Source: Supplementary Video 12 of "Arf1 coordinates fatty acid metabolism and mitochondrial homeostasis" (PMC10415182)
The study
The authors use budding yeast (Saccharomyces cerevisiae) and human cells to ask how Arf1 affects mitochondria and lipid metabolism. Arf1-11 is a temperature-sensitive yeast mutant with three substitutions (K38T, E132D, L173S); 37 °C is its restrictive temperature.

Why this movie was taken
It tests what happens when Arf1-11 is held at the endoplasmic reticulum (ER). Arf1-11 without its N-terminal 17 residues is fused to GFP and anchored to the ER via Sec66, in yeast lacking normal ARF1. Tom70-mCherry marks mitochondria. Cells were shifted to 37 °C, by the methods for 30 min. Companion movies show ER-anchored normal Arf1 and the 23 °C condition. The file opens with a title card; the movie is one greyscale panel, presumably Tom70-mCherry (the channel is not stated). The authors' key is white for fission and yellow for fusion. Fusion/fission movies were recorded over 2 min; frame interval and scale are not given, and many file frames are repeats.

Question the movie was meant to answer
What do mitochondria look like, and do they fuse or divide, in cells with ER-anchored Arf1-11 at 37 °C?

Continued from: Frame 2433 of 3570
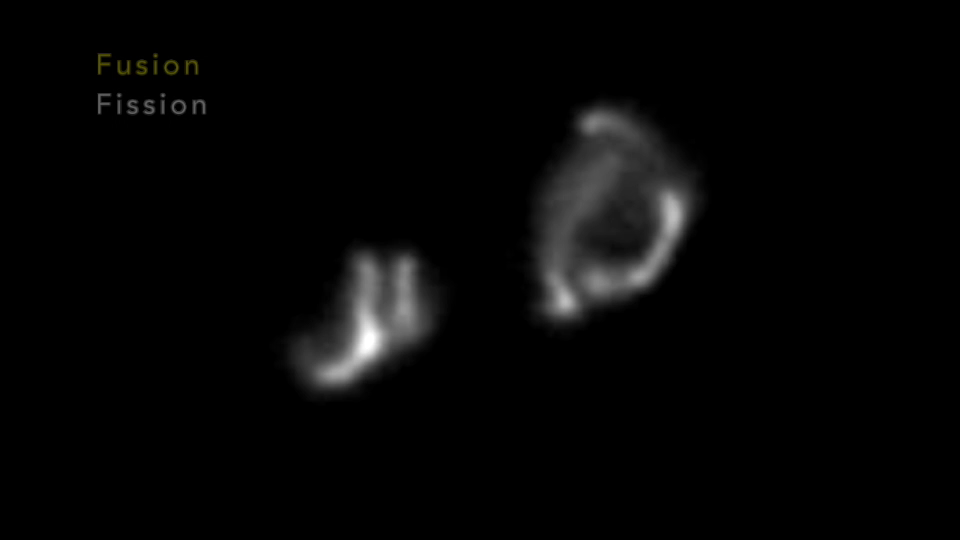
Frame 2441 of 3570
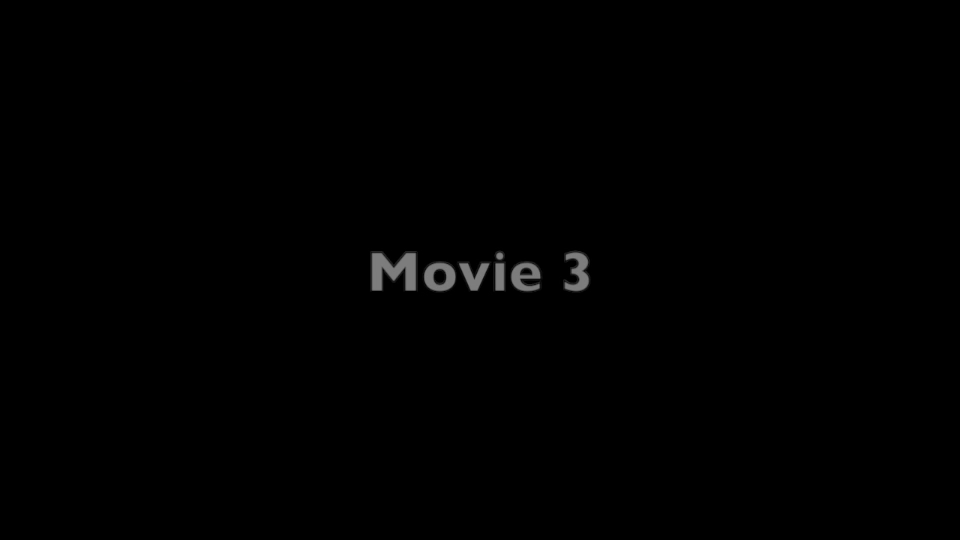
The second group of cells has left view, replaced by a "Movie 3" card, with extended tubules in both cells and the larger cell's marked division site nearly closed again. Across the two recordings, the authors mark three fusions and one fission. With Arf1-11 at the ER at 37 °C, both processes therefore appear able to occur, even within one cell.

The larger cell's basal join broke within about seven time points of forming, and the two ends had come close again by the end. In mammalian cells, some mitochondrial fusions are similarly brief and quickly followed by fission [PMC3359327], but here a touch that never merged membranes would look much the same with Tom70 alone.

The apparent excess of fusion cannot be read as a shifted balance, since the cells are few and perhaps chosen for their events. The next recording will probably show other cells, and only matched counts from ER-anchored normal Arf1 and 23 °C could reveal a slowing of either process.

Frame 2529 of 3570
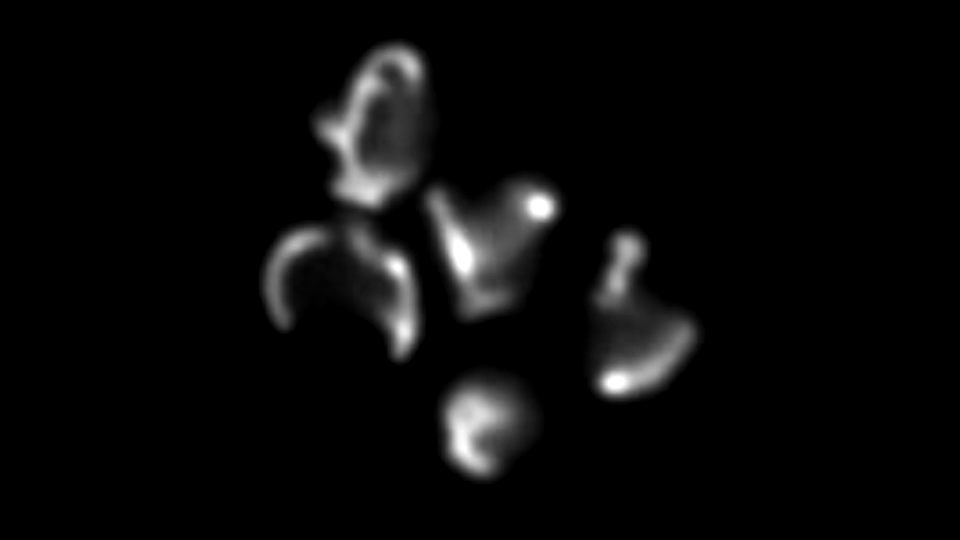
The mitochondria in this third group of cells are again mostly extended tubules, so across three fields the strain shows neither wholesale fragmentation, as expected if Fzo1 failed, nor general collapse into one clump. Neighbouring cells nevertheless differ. The uppermost cell's network forms a nearly closed loop around a dark interior, with a short side branch. The cell below it has two cortical arcs on opposite flanks, probably pressed outward by the vacuole. The smallest cell, perhaps a bud, has a compact hook.

The central cell has a straight tubule with a thick, bright middle and, across from it, an intense spot. Such spots could be swollen or clustered mitochondria, or tubules seen end-on; faint haze between spot and tubule leaves a link out of focus possible. The gaps between the two arcs, and between the rightmost cell's beaded tubule and its curved one, are possible fusion sites or past divisions. Nothing is marked yet, so this is only a starting state.

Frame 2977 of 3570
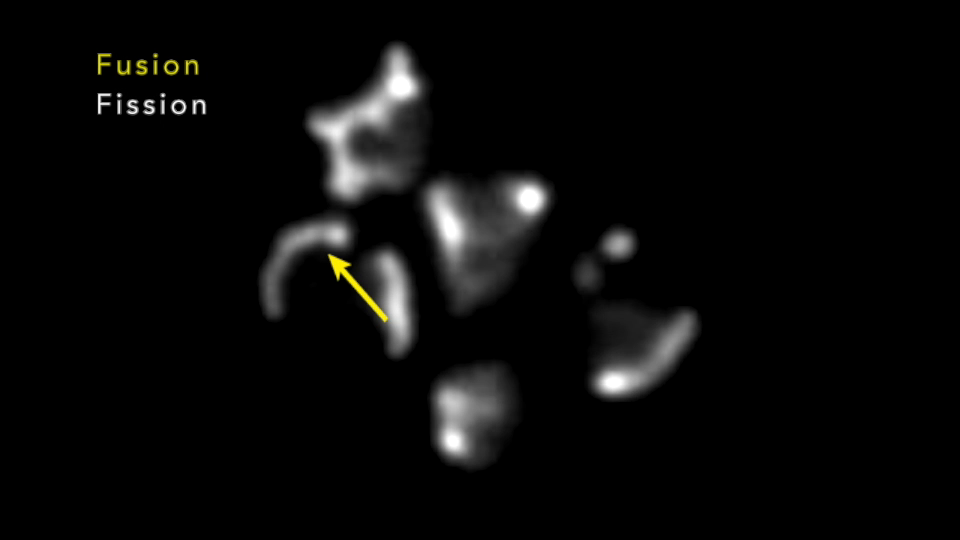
The cell with two cortical arcs moves a piece of mitochondrion from one flank to the other, so the gap I flagged is a real exchange site. The faint upper end of one arc wavers, rejoins, then separates as a spot that stays alone for about thirteen time points. The spot first touches the opposite arc, swings back against its old arc for about three time points, briefly almost bridging the two, and only then settles as the opposite arc's bulbed tip. The donor arc is left shorter. The authors mark the joining as fusion, presumably by Fzo1. The separation looks like a Dnm1 cut but is unmarked as yet, and a thin, out-of-focus link could mimic it.

The uppermost cell has another marked fusion at its base. The side branch and main tubule spread into a V, and a strand from the main tubule suddenly meets the base at the mark, closing a second, small loop. About three time points later its lower end is free again. The network then tightens into a small, angular ring. The strand appears as the loop's hooked end vanishes, so a limb swung down or the whole network rolled; overlap could mimic the join.

The rightmost cell's beaded tubule curls and ends as two spots, through division or tilting. The marked totals are now five fusions and one fission.

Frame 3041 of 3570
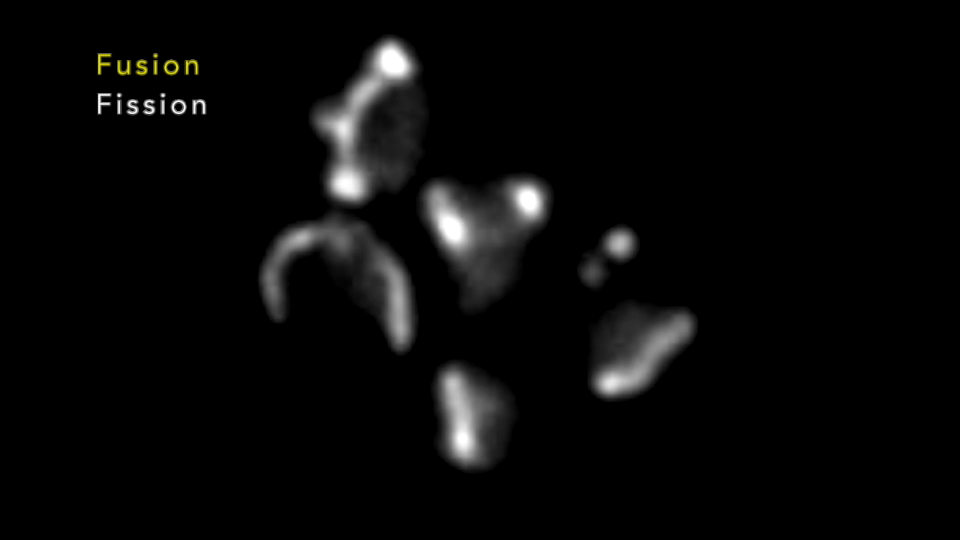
The cell with two cortical arcs now seems to extend the exchange into a tentative bridge between the arcs themselves. The shorter arc first bends its tip toward the other, whose bulb merges into a more even tubule, as a fused piece should when it is absorbed. The tips nearly meet, draw apart, and in the last view a faint Tom70 strand spans the gap. It could be a thin new connection or a tubule rising into focus, and no fusion is marked for it.

The uppermost cell's ring opens as its inner side fades gradually, leaving a cortical tubule with a spur and bright ends. Slow dimming suggests tilting more than a sudden Dnm1 cut, so the ring may never have been a stable closed loop. The smallest cell's compact hook resolves into a straight tubule, probably by rotating into plane. The rightmost cell's two spots stay separate, and its lower tubule only kinks.

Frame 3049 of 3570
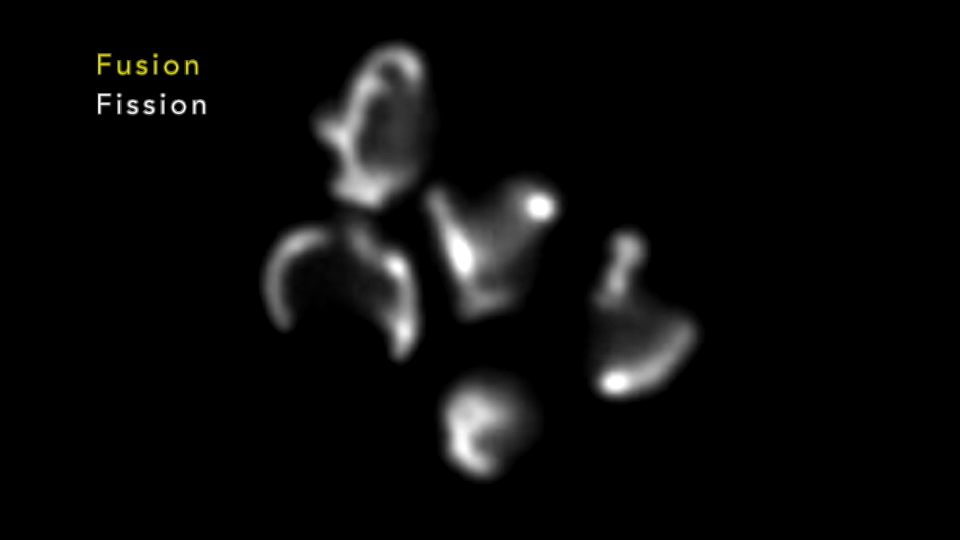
The third group of cells ends its recording with the tentative bridge between the two cortical arcs unconfirmed, and a replay now appears to begin. All five cells regain their starting mitochondria in one step: the uppermost cell its loop, the smallest its compact hook, the rightmost its beaded tubule, and the two-arc cell its open gap. Simultaneous changes in separate cells would not come from Fzo1 or Dnm1, so the reopened gap is not fission and the rejoined spots are not fusion.

Having start and end together shows the net remodelling. The two-arc cell shifted mitochondrial material from one flank to the other, while the rightmost cell's tubule was reduced to two spots, by division or tilting. The central cell kept its tubule and bright spot apart, losing only a basal foot to haze, probably through focus. The count stays at five marked fusions and one fission; as in Movie 2, this replay may mark other sites.

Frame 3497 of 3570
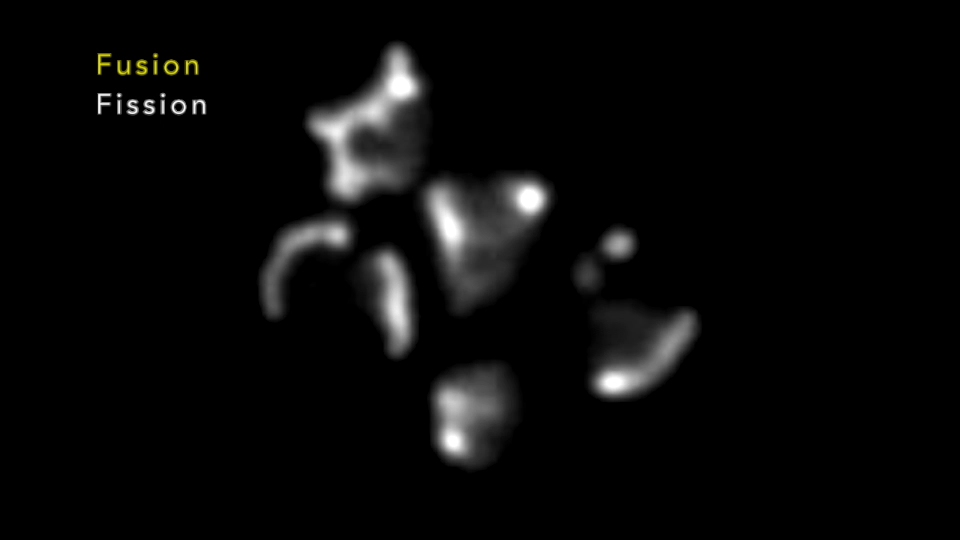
The cell with two cortical arcs divides one mitochondrion and passes the cut piece to its neighbour. This replay now marks as fission the separation I had left unconfirmed. The right-hand arc's faint end first wavers, then looks continuous again, so its early dimming was probably focus. It then pinches off as a spot that stays isolated for about thirteen time points, roughly 25 s if one showing spans two minutes. Dnm1 presumably makes the cut, and the donor's new end briefly rounds up, as a freed tubule end might. The piece then hesitates: it touches the opposite arc, falls back against the donor for about three time points, and finally joins the opposite arc as its bulbed tip, presumably through Fzo1.

The uppermost cell also has a fission marked at its base. A strand swings onto the base, stays for about three time points, and then its lower end lets go and hangs free, so the visible order is join first, then break. The fission mark is already up before the join, so it shows the site, not the moment. A roll of the network could mimic both steps. A faint base reappears as the ring tightens.

The rightmost cell's tubule again becomes two spots, unmarked. The totals are now five fusions and three fissions, which weakens the earlier apparent excess of fusion.

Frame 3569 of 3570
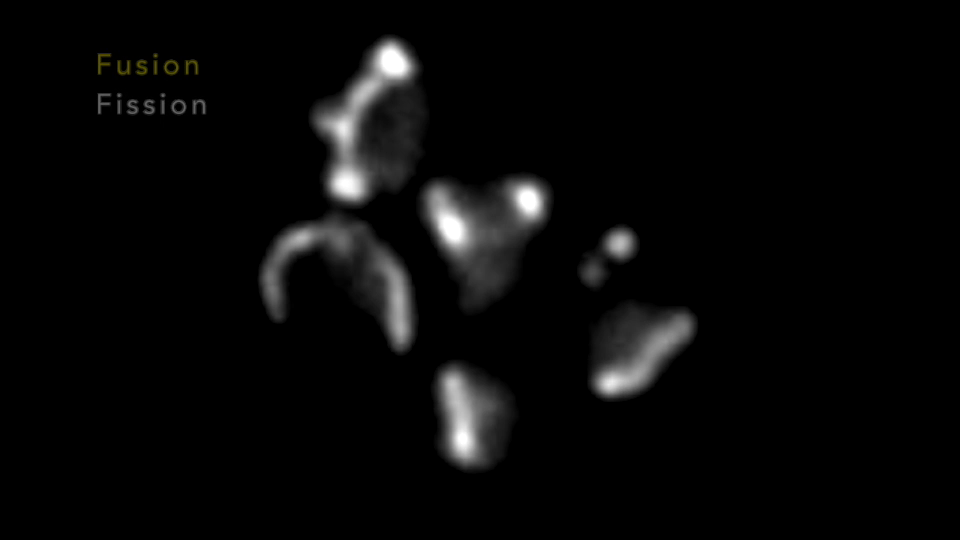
The cell with two cortical arcs again brings its mitochondria close to a further join, but this ending replays one already seen and is no independent confirmation. The donor arc, already shortened by the marked fission, bends its tip toward the other arc, nearly touches it and draws back. A faint strand spans the gap only in the last view, so whether it would have lasted is unknown. Repeated approach fits tethering or actin-based movement before fusion, though a tubule rising into focus would look similar. The uppermost cell's basal strand fades stepwise as its ends brighten, again favouring tilting over another cut.

No new events are marked, leaving five fusions and three fissions across three fields. ER-anchored Arf1-11 at 37 °C therefore leaves mostly tubular mitochondria that apparently can still fuse and divide. Whether either rate is altered requires the companion movies and matched counts.

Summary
Budding yeast balance mitochondrial fusion, driven by Fzo1 and Mgm1, against Dnm1-driven division. Here Arf1-11, without its membrane-inserting helix, is held on the ER, while Tom70-mCherry (presumably the channel shown) outlines mitochondria. The file joins three fields, each shown twice with about 60 time points per showing, or roughly 2 s each if one showing spans the two-minute recording. Cells should already have spent about 30 min at 37 °C.

In the first field (frames 265–1297), the central cell's curved tubule swings inward and joins an arm, an author-marked fusion. In the second (1393–2433), the larger cell makes then breaks a basal join, and just afterwards links its polar mitochondrion to a flank tubule: two fusions and one fission. In the third (2529–3569), one cell cuts a piece from one cortical arc and adds it to the opposite arc, while in the uppermost cell a strand joins the base and soon lets go. Most cells keep extended tubules throughout. The totals are five marked fusions and three fissions.

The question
Mitochondria in cells with ER-anchored Arf1-11 at 37 °C are mostly extended, cortical tubules, with some compact pieces and bright bulbs, and they apparently both fuse and divide. Fusion is best supported by the first field's join, which holds for over half the recording. Fission is best supported by the piece released from the arc, isolated for about thirteen time points (marked by frame 3497), and next by the basal break at frame 2369, which stays open for nearly thirty time points but almost closes again by 2433. The polar join and the uppermost cell's brief events are less secure, because focus, rolling or overlap could mimic them.

The companions sharpen this. Un-anchored Arf1-11 at 37 °C shows many compact or clumped mitochondria, one marked fusion and no marked fission. ER-anchored normal Arf1 at 37 °C (three fusions, two fissions) and ER-anchored Arf1-11 at 23 °C (two fusions, four fissions) show tubules like those here. Holding Arf1-11 at the ER therefore does not visibly reproduce the compact form, so where the mutant acts probably matters. Few, possibly chosen cells mean that rates cannot be compared, and Tom70 cannot show matrix mixing.

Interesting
First, one cell passes a mitochondrial piece between separate arcs (frames 2977 and 3497). The piece touches the recipient, falls back against the donor, then joins the recipient, as if contact were reversible before fusion commits. I am moderately confident of the transfer, less of the mechanism or purpose. Photoactivating a matrix marker in one arc, with and without Dnm1 or Fzo1, would test it.

Second, some joins are short-lived: about seven time points at the base of the second field's larger cell, three in the uppermost cell, and some eighteen at the polar arc. This could mean tethering without full merger, or fusion followed by division, a paired order also reported in mammalian cells [PMC3359327]. Confidence is low to moderate. Fast three-dimensional imaging of outer-membrane and matrix markers, against ER-anchored normal Arf1, would separate these.

Third, tubules often carry bright bulbs, especially in the uppermost cell by frame 3569. These could be swollen ends, membrane accumulation or tubules seen end-on. Confidence is low. Electron tomography or super-resolution imaging with an ER marker would show their shape and whether ER contacts coincide; bright, thick spots also appear in both ER-anchored companions, so they need not reflect the mutant at 37 °C.

